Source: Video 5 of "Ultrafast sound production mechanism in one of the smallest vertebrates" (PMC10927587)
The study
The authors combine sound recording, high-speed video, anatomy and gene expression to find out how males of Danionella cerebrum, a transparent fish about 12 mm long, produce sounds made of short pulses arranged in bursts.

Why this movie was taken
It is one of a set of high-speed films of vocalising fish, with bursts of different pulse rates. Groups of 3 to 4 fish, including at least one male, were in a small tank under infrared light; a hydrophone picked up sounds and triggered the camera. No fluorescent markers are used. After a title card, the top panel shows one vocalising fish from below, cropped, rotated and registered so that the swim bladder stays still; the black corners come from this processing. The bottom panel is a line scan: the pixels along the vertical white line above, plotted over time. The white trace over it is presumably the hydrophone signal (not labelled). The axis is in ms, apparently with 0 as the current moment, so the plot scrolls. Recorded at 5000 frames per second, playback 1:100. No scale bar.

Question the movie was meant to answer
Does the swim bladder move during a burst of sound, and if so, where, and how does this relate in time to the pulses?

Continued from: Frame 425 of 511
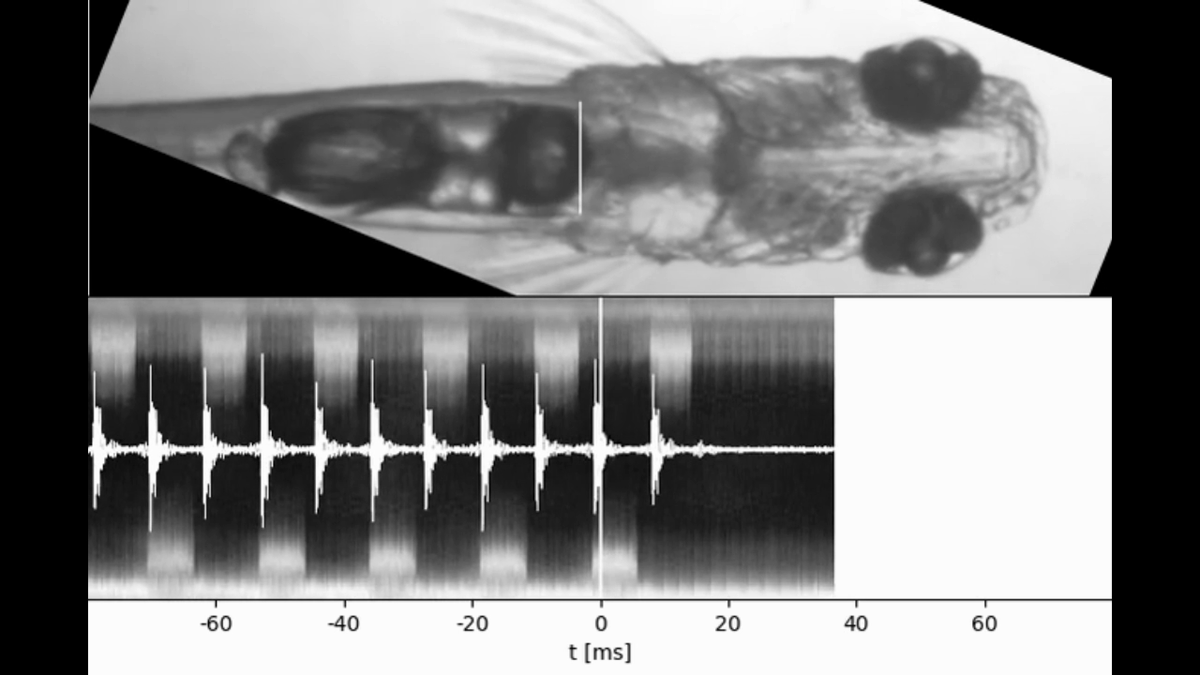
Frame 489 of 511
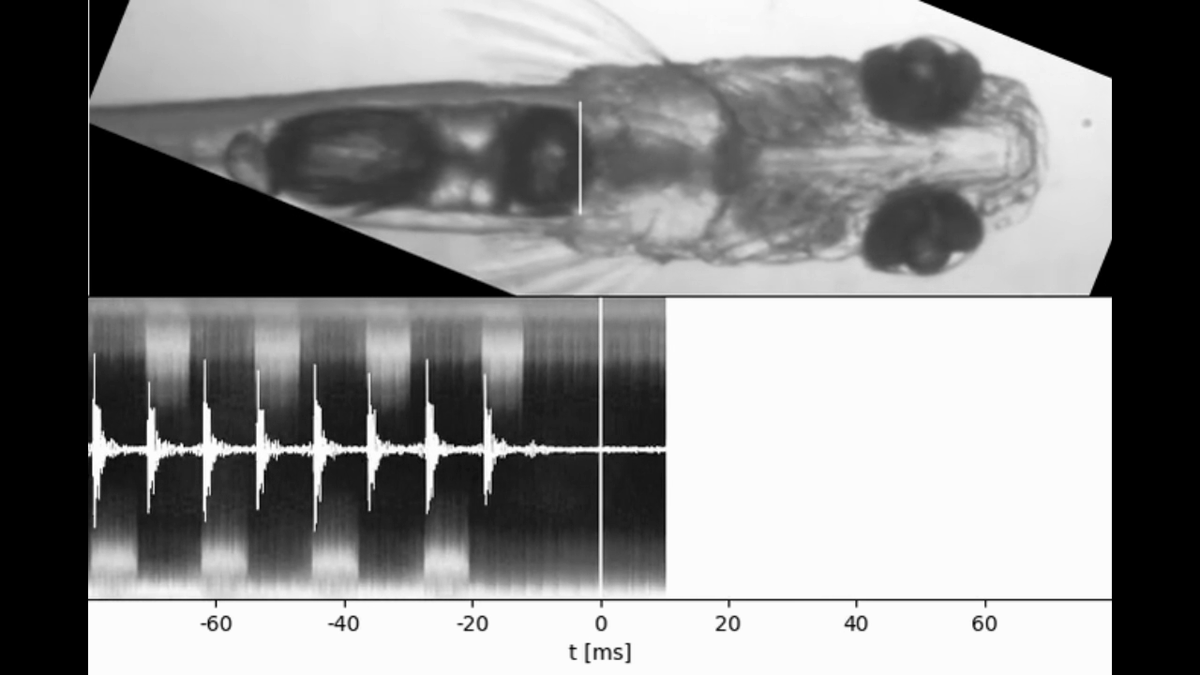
The male finishes the burst in this interval. The louder flank releases, the opposite flank delivers the last strike and lets go after about 6.5 ms, and then neither side fires again. About 18 ms after that final pulse, both front corners of the anterior chamber are dark, and two beats expected from the earlier rhythm have passed without a sound spike or an edge shift. Sound and bladder displacement thus stop together, which strengthens the link between them.

The preparation stops too. The louder flank should have begun its forward creep while the last strike was still held, but the structure beside the chamber stays back, and the opposite flank prepares no further strike either. The creep is therefore not a passive result of the other side pushing the bladder; it probably belongs to the coming strike. The central command seems to have ended before the next beat was loaded, rather than a loaded strike failing to fire.

Both bladder edges now sit close to where they sat during the brief rests between strikes, so the uncompressed bladder is its resting state. The trunk and pectoral fins barely change pose, as expected if calling uses a dedicated apparatus rather than swimming movements.

The faint ripple after the last release comes slightly before the first missing beat. With no preparation and no edge movement beside it, a weak extra strike is unlikely. Its delay matches the ripples after earlier releases, so it is probably the release itself settling.

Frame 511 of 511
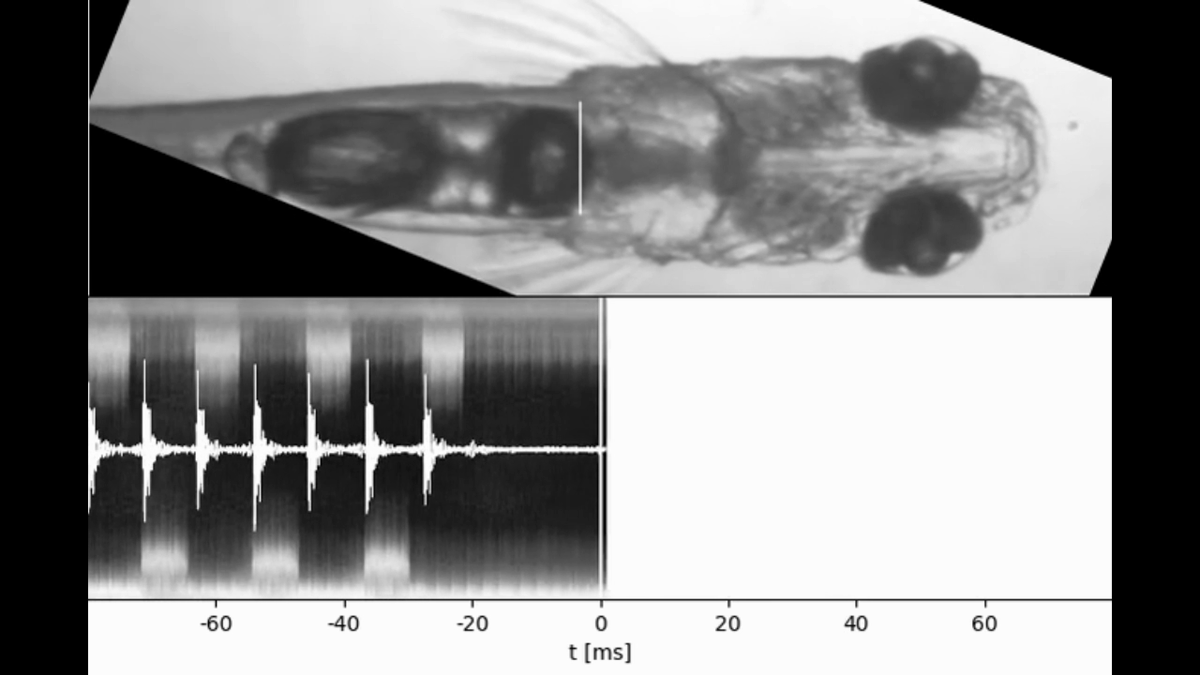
The male stays silent and the bladder stays at rest for the last 9 ms or so: both front corners of the anterior chamber are dark, neither edge shifts, and a third expected beat passes unfilled. The tissue beside the chamber shows no renewed creep on either side. With no strike, there is no displacement and no pulse, so the rest state needs no visible cycling of the wall.

Over the whole burst, the answer is clear: the swim bladder region moves, mainly at the front flanks of the anterior chamber, one side per pulse in strict alternation. Each shift starts about 0.2 to 0.5 ms before its pulse, which favours an inward hit as the sound source; the hold is quiet and the release adds only a faint ripple. Two sides at about 57 Hz each therefore make a call near 115 Hz.

The film shows a slow shift beside the chamber before each hit, but not which part delivers it. Muscle, rib and cartilage, and the motor rhythm presumed to time them, remain inferences that need the anatomy and nerve or muscle recordings.

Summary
The male calls by displacing the front flanks of his anterior swim bladder chamber one at a time, left and right in turn. From the first recorded moment (frame 123) he produces 16 pulses over about 131 ms, eight per flank and about 8.7 ms apart. That is near 115 Hz, with each side at about 57 Hz. In each cycle tissue beside the chamber first shifts slowly for about 6 ms on the side about to strike. That flank then indents abruptly, 0.2 to 0.5 ms before a sound spike, stays displaced for about 7 ms and snaps back. Neither side is displaced for 1 to 2 ms before the other flank fires. The burst stops abruptly: no spike follows for the last 27 ms or so, and the bladder stays still for about 21 ms after its final release (frame 511).

Gas is very compressible, so a fast inward hit would radiate a pressure pulse. Anatomical work describes a drumming muscle, enlarged fifth rib and conical cartilage on each side that could deliver it [PMC8460714]. A central motor rhythm probably sets the alternation. This film does not identify these parts or their activity.

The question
The movie answers clearly that the bladder moves, where and when, and partly how. Displacement is local to the front flanks of the anterior chamber, while the rear chamber keeps its outline. Every complete cycle in the line scan pairs one pulse with a shift on one side only, and the sides alternate strictly (frames 131, 295, 375). After the last strike and its release, preparation, movement and pulses all cease (frames 489, 511). Pulses accompany the onset of displacement, with no comparable spike at release. Inward compression is inferred from edge brightness and the lost dark corner (frames 195, 345). What strikes the bladder is not shown, and the burst's start probably lies before the record.

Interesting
1. Before every strike that can be followed, a structure beside the chamber creeps for about 6 ms (clearly toward the head on one flank) while the bladder barely changes, and then the wall indents within about 0.5 ms. No creep precedes the beats missing at the end. This fits slow loading and sudden discharge of an elastic or latched striker. The movement is clear; its identity and the storage of energy are guesses. Faster imaging of rib, cartilage and wall, with muscle recordings, would test it.

2. One flank gives slightly stronger pulses, followed by shorter gaps (about 8.4 against 8.9 ms). This could be unequal muscles, skeleton or motor drive. I am moderately sure of the pattern, but hydrophone direction could explain the amplitude. Recording the same male at several orientations, or silencing one side, would separate these.

3. A faint sound ripple follows release by about 1.4 ms, not only at the end but after each release of the weaker flank. After the stronger flank lets go, the next pulse comes too soon to show it fully. In another of the study's films, a male with holds of only about 4 ms shows a ripple correspondingly sooner after each pulse. That favours a weak release sound over a tank echo at a fixed delay. Confidence is moderate; recordings in tanks of different size would test it.

